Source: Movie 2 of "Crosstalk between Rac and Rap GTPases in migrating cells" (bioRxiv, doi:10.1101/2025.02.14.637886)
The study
The authors use live-cell activity sensors and light-based perturbations in A431 cells, a keratinocyte-derived human cancer line, to study how the small GTPases Rap, Ras and Rac behave during cell migration and whether they influence one another.

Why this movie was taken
It is part of the basic description of Rap activity in single, unperturbed migrating cells. One A431 cell on fibronectin-coated glass is filmed by TIRF microscopy, which detects fluorescence close to the glass. Single panel, two colours overlaid. Green: Rap activity sensor (mCitrine-2xRalGDS-GBD, expressed at very low level), which moves from the cytosol to the plasma membrane where it binds active Rap, so a brighter TIRF signal reports more active Rap. Magenta: a soluble fluorescent protein used as a cell volume marker, to show the cell independently of Rap activity. Similar amounts of both look whitish. 6 frames per min (10 s apart), 180 frames, about 30 min; the printed clock is in h:min. No scale bar in the frames.

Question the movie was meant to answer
Where in the cell is Rap active over time, and how does this relate to movements of the cell edge?

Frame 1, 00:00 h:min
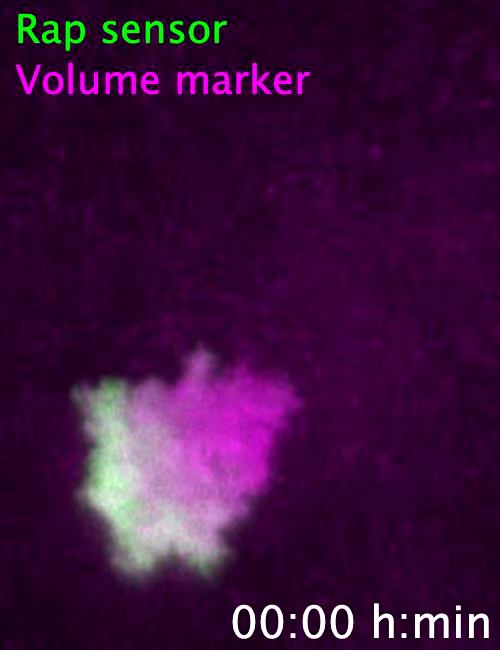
This A431 cell adheres to fibronectin through integrins and crawls by pushing its edge out with actin while retracting elsewhere. Rap is a membrane-anchored switch: exchange factors load it with GTP, and GAPs shut it off. In other cells, active Rap recruits effectors such as RIAM and talin that activate integrins, so it could couple adhesion to edge movement. The sensor borrows RalGDS's Rap-binding domain, and its very low expression limits competition with Rap's own effectors and keeps unbound cytosolic signal small. The movie asks whether Rap activity precedes, accompanies or follows protrusion and retraction.

Rap activity is already polarized in this cell. Sensor is enriched over volume marker along one flank and around the adjoining lobed end, while the opposite side is dominated by volume marker, so soluble protein fills it but little active Rap is reported at its basal membrane. A small projection between these regions has an intermediate balance. The Rap-rich side is probably the current front, but one frame cannot show which edges are advancing. Part of the contrast could also reflect geometry, since a thin lamella holds less cytosol per membrane area and a thicker or less closely attached region would look volume-marker-rich.

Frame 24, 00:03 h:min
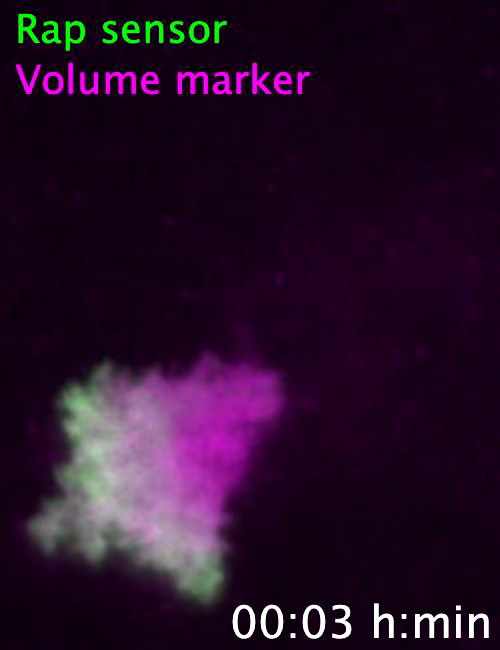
The cell is now moving with its Rap-active side in front, which supports the earlier guess about polarity: the sensor-rich flank advances while the Rap-poor opposite side draws inward. Actin polymerization probably drives the front and actomyosin contraction the rear, though neither is labelled.

Rap activity and edge advance are not matched uniformly along the front. Sensor strengthens along the flank during the first minute or two as this edge broadens outward, then weakens relative to the volume marker. Yet a narrow projection keeps extending from the flank's lower corner with only intermediate sensor, so here protrusion continues as the Rap signal declines. GAPs may be turning Rap off behind an earlier burst, although bleaching or thickening could add to the dimming. At the lobed end, one lobe is withdrawn while its neighbour extends and stays sensor-rich, suggesting that Rap activity is tuned locally within the front.

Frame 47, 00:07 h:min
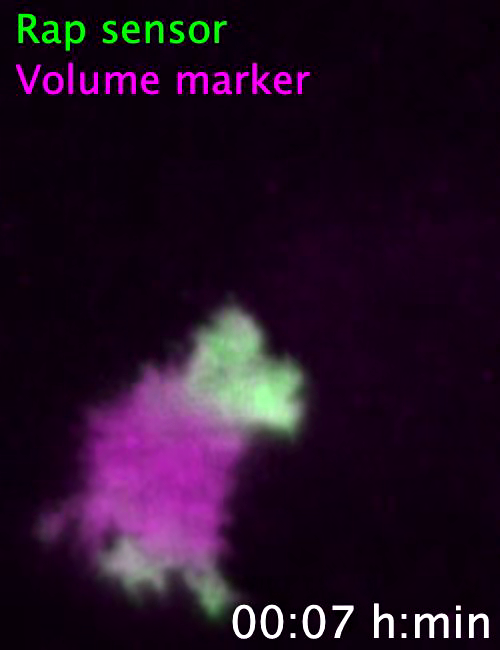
The cell is reversing its polarity: the corner that was part of the Rap-poor rear becomes the main protruding, Rap-active front, so the front I described earlier was only temporary. Sensor fades from the old flank first, and that edge then pulls inward, leaving a broad Rap-poor cell body. Strong sensor gain elsewhere makes bleaching a poor explanation for that loss.

At the opposite corner, sensor rises slowly from about 4.5 min while the edge barely moves, then climbs steeply in the last minute as two lobes push out. Rap activation therefore seems to begin before the main expansion there. Yet a thin, volume-marker-rich spike extends beside it before gaining sensor and widening into one of the lobes, so Rap is not always first.

The lower end is not simply switched off. Between about 4.5 and 6 min sensor strengthens again along the middle of the lower margin and a notch there fills, but the end makes no clear outward advance, so a Rap rise need not launch a protrusion. It then weakens, leaving the lower lobes partly sensor-rich. Both ends can thus gain activity at once while the flank loses it. They could still compete for activators such as GEFs, and because total basal sensor stays roughly steady until the last minute, competition for scarce sensor could exaggerate the switch.

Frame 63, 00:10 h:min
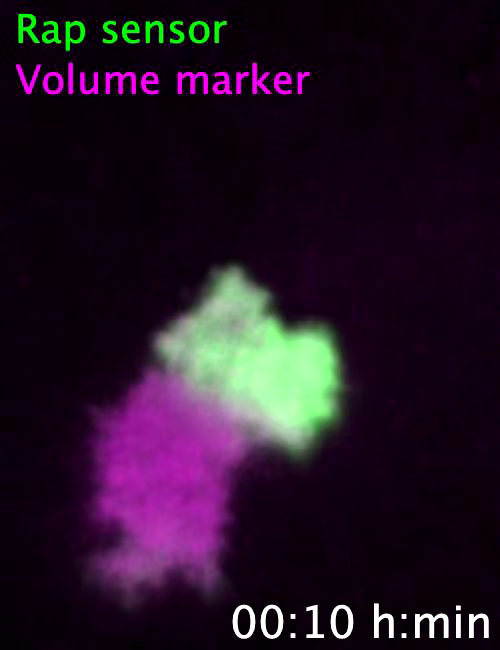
The cell consolidates its new polarity: one end becomes a broad Rap-active front while the former front is switched off. The two upper lobes merge by about 8 min as the notch between them fills. Sensor rises across the whole lamella rather than only at its rim, ending fairly abruptly at the Rap-poor body, so activators or GAPs are probably confined regionally.

By about 9 min the front itself becomes uneven. The side lobe stays strongly Rap-active and pushes outward, whereas its neighbour loses sensor relative to volume marker yet still extends at its tip and toward the old flank. High Rap activity therefore accompanies the strongest advance but is not needed at that level for every protrusion.

At the old front, sensor fades steadily, but the edges do not follow at once: one lobe even creeps outward until about 9 min, its neighbour holds its length until nearly 10 min, and only the narrow projection clearly shortens, so Rap loss again precedes most retraction. Total basal sensor rises by more than a third between 7 and 10 min, so the new front gains much more than the old one loses. This points to net Rap activation there, although competition between ends may add to the fading.

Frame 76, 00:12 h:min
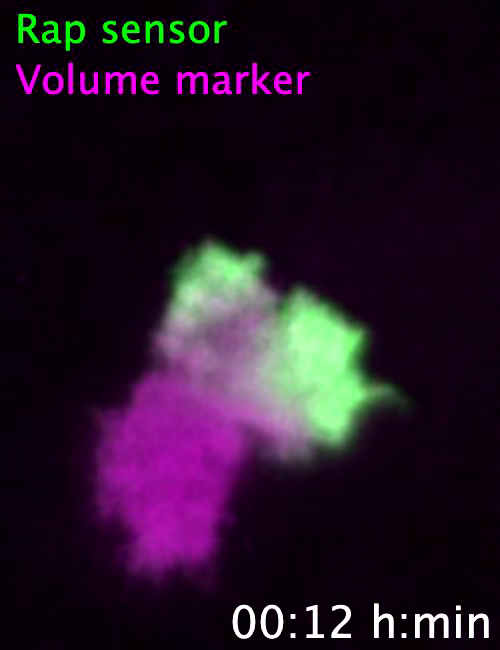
The cell is breaking its broad front into two Rap-active zones that travel outward with the advancing edges. In the side lobe, sensor stays high near the moving margin but fades from the base and lower corner, so the zone's rear boundary follows the edge. Rap is probably being inactivated behind the front, perhaps by GAPs, although thickening there would also raise volume marker. The fading lower corner holds its position, so Rap loss does not bring immediate retraction.

The upper lobe regains sensor at its tip from about 11 min, having kept advancing while its signal was low. Here Rap reactivation accompanies or follows protrusion rather than starting it. The side lobe also extends a thin, filopodium-like spike, faint at first and then sensor-rich at its base.

At the former front, the remaining sensor disappears as the lower lobes withdraw, with fading slightly ahead of most retraction. Two active zones coexist, so any competition is not strictly winner-take-all.

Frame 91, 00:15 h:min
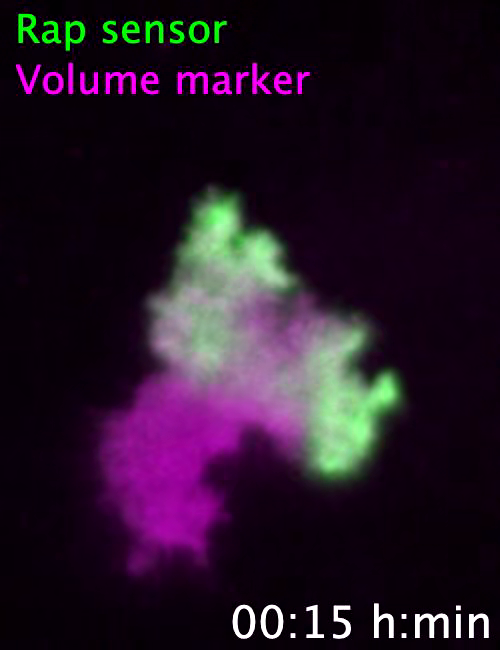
The cell redistributes Rap activity within its front, and the edges follow with different delays. In the side lobe, sensor falls relative to volume marker from the inner and upper part, most steeply between about 13 and 14 min, leaving activity at the lower outer corner, which keeps advancing. The sensor-poor upper corner then pulls back slightly. The thin spike stops lengthening but thickens into a sensor-rich knob, so Rap activity accompanies its widening, not its initial extension.

The upper lobe advances steadily as two Rap-active tips, one spreading sideways toward the side lobe. Behind them, sensor partly recovers near the old flank from about 14 min with little edge movement. Sensor released by the side lobe could contribute, as could new Rap activation.

The Rap-poor margin between side lobe and body, which had held its position, now withdraws into a deepening concavity, supporting delayed retraction after Rap loss. Actomyosin probably pulls it in as adhesions weaken, while the tail tip barely moves and probably remains attached.

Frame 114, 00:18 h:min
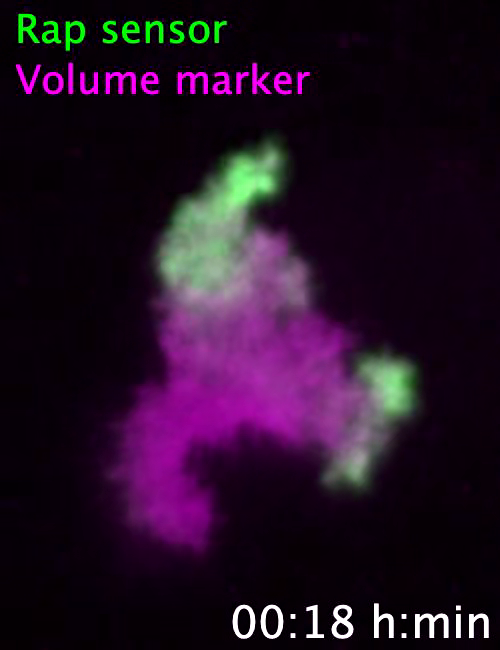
The cell is shrinking its Rap-active territory to separate outer tips and switching Rap off across the lamella between them. The two lobes lose sensor together without matching gains elsewhere: total basal sensor falls by about a third while volume marker drops only slightly. This favours real inactivation, perhaps by GAPs, over mere transfer of sensor between ends; bleaching alone would not spare the tips. The recovery near the old flank was therefore transient, and its edge now draws in slightly.

In the side lobe, the former lower active corner dims from about 15 min and pauses, pulling in a little by 16.5 min. It then creeps outward from about 17 min at a lower, intermediate sensor level, while the knob grows into a Rap-rich lobelet. The sensor-poor upper corner extends briefly, then retracts. The upper lobe's sideways tip brightens, then loses sensor from its base outward and stalls without clearly retracting. Its leading tip bends into a new extension that is dim near 18 min and gains sensor only afterwards, so Rap again follows protrusion.

The Rap-poor tail now shortens and loses its thin fibres, probably as adhesions release.

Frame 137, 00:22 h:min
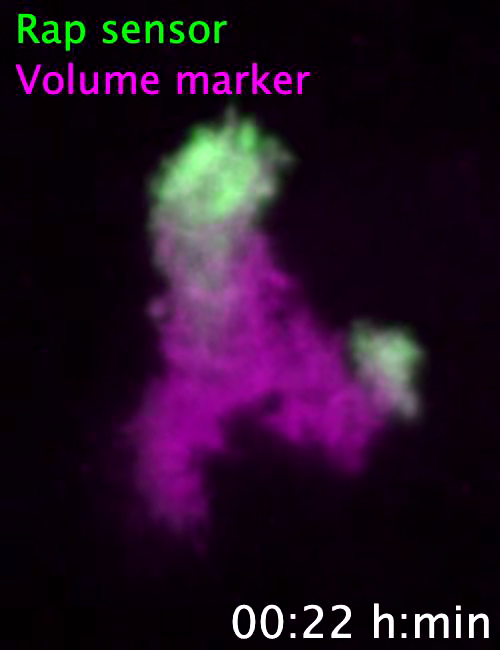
The cell gathers its Rap activity into one broad leading cap and resumes directed advance. The shoulder beside the narrow leading tip pushes out by 19 min with only intermediate sensor, the notch between them fills, and strong Rap activity then spreads across the merged front by about 22 min. Here Rap activation again follows initial protrusion, then accompanies its broadening. Sensor fades behind the cap, so the active zone moves forward with the edge, probably through inactivation at its rear.

The stalled sideways tip loses its last sensor by about 19-20 min and only then withdraws, another delayed retraction after Rap loss. In the side lobe, the lower corner becomes Rap-poor but barely retreats. The lobelet dims until nearly 21 min, then regains sensor as it widens upward. This recovery while the main cap stays bright argues against simple competition for sensor and shows that Rap can be locally reactivated within a minute or two.

The Rap-poor tail shortens slightly and narrows, probably under contraction.

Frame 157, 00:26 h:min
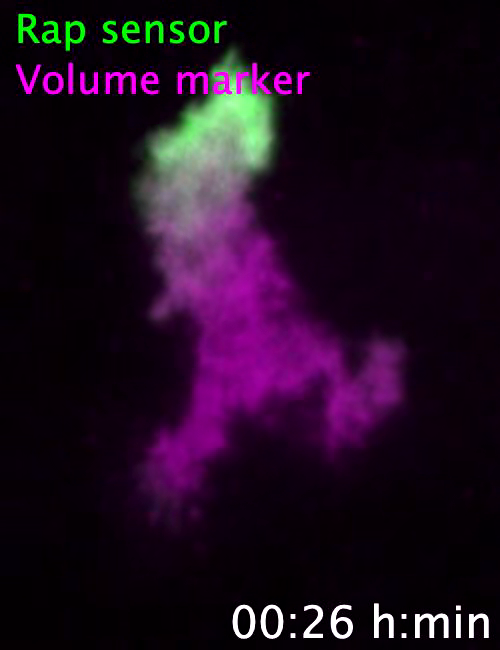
The cell concentrates Rap activity before a new forward push. Between 22 and 24 min the leading tip gains little ground, while sensor in the broad cap resolves into two intense patches at the margin. These patches merge as the front advances faster into a tapered tip after about 24 min. Here strong Rap activation precedes the main advance, unlike the previous surge. Meanwhile a sensor-poor spur beside the cap withdraws, yet the old-flank shoulder bulges sideways with only intermediate sensor. Activity fades behind the front, consistent with continued inactivation at its rear.

The side lobe's Rap recovery was brief. Its sensor falls steadily from about 23.5 min to a small fraction of its peak, and over the same minutes the outer lobe draws in and loses roughly 40% of its footprint. Rap falls faster than the area does, but neither change clearly comes first. This could reflect GAP activity, though sensor moving to the brightening front could contribute.

The Rap-poor body and tail narrow markedly, probably through actomyosin contraction. The tail tip barely moves, and a small nub on the old flank holds while the edge below it retracts, suggesting that adhesions persist at both sites despite little detectable Rap activity.

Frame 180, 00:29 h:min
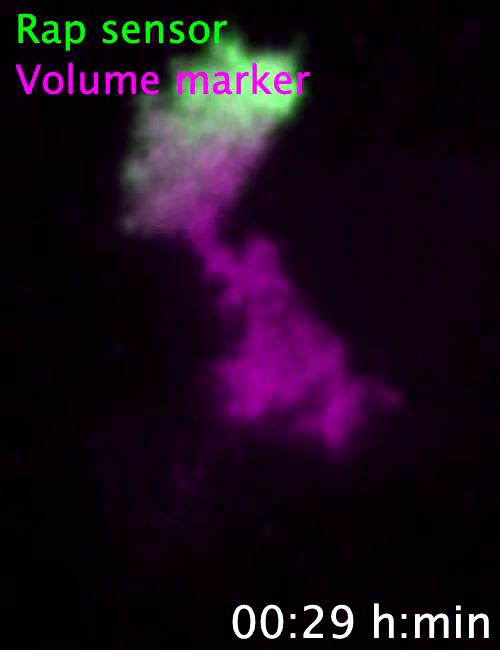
The cell stretches between an advancing Rap-active front and a Rap-poor rear that lags behind. The waist narrows progressively to a thin neck, probably through contraction and loss of basal contact. TIRF would miss any connection arching above the glass, so this is not evidence of fragmentation.

The leading cap turns away from the old flank. Its tapered tip becomes a broad front by about 27 min, with sensor already strong as it spreads sideways. After about 28 min sensor fades on the old-flank side, yet that edge still bulges slightly. The cap's opposite trailing corner dims by about 27 min, before withdrawing into a smooth oblique edge, another case of Rap loss preceding retraction.

The tail's bridge disappears by 27 min. Its tip fades in place, leaving faint puncta, which suggests lasting adhesion followed by detachment, drainage or remnants. The old-flank nub finally yields, and the side lobe loses its last sensor early, then collapses to a thin projection.

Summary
Rap is a membrane-anchored switch, turned on by GEFs and off by GAPs. Its effectors activate integrins in other cells, so it could link adhesion to edge movement. This A431 cell keeps Rap active in a few changing territories at its margin, while its body and tail stay Rap-poor.

At 0-3 min, one flank and the adjoining lobed end are Rap-active, and the flank advances. By 7 min the cell has reversed: the formerly Rap-poor corner is the active front, and the old front, after a brief rise at its lower margin, loses its remaining activity by about 12 min. The new front splits into two active lobes, and by 18 min activity has shrunk to their outer tips. By 22 min Rap activity spreads across one broad leading cap, which advances and turns through 29 min. The side lobe regains activity until about 23 min, then loses it and collapses. The tail narrows and largely leaves the TIRF field, and a thin neck joins front to rear, probably through actomyosin contraction.

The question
The movie answers this partly. Where Rap is active is clear: sensor is enriched at protruding lobes and depleted in the body and retracting tail (7, 15, 22 and 29 min). Active zones travel outward with the edge and fade behind it. Geometry alone is unlikely to explain this: in another A431 cell of this study carrying a control sensor, the sensor-to-volume ratio varies only about twofold across the cell, against more than fivefold in most frames here.

Over the first 23 min, sensor near the edge correlates best with edge speed about 1-1.5 min earlier, so on average Rap activity trails protrusion and persists after it. The correlation is broad, however, and individual events differ. Sensor rises before the main expansion at 5-7 min and before the push after 24 min, but follows initial protrusion at about 11 and 18-22 min, and a rise at the lower margin near 5 min brings no clear advance. Rap loss often precedes retraction, as at the old front and the sideways tip, while in the side lobe both begin together after 23 min, and some Rap-poor edges hold or even extend. High Rap activity therefore accompanies strong advance without being strictly required or sufficient. One unperturbed cell cannot show causation.

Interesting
1. Rap-poor edges often hold for minutes before withdrawing (lobe concavity, 12-15 min; old-flank nub, 22-29 min). Existing adhesions may outlast active Rap. I am fairly confident of the delay but not its cause. Image Rap with paxillin or talin, and recruit a RapGAP to an edge by light.

2. The front and side lobe gain and lose Rap activity partly independently: total basal sensor rises by more than half from 6.5 to 15 min, both lobes dim together at 15-19 min, and the side lobe recovers at 21-23 min while the cap stays bright. This suggests local GEF/GAP control rather than competition alone. Confidence is moderate, because sensor is scarce. Vary sensor level, and activate Rap at one end while watching the other.

3. Active zones end rather abruptly and follow the advancing edge, suggesting regional activation with inactivation behind. Confidence is good for the pattern and low for the mechanism, since local thickening or membrane folding could contribute. Use a membrane marker, a binding-dead sensor in the same cell and RapGAP depletion.

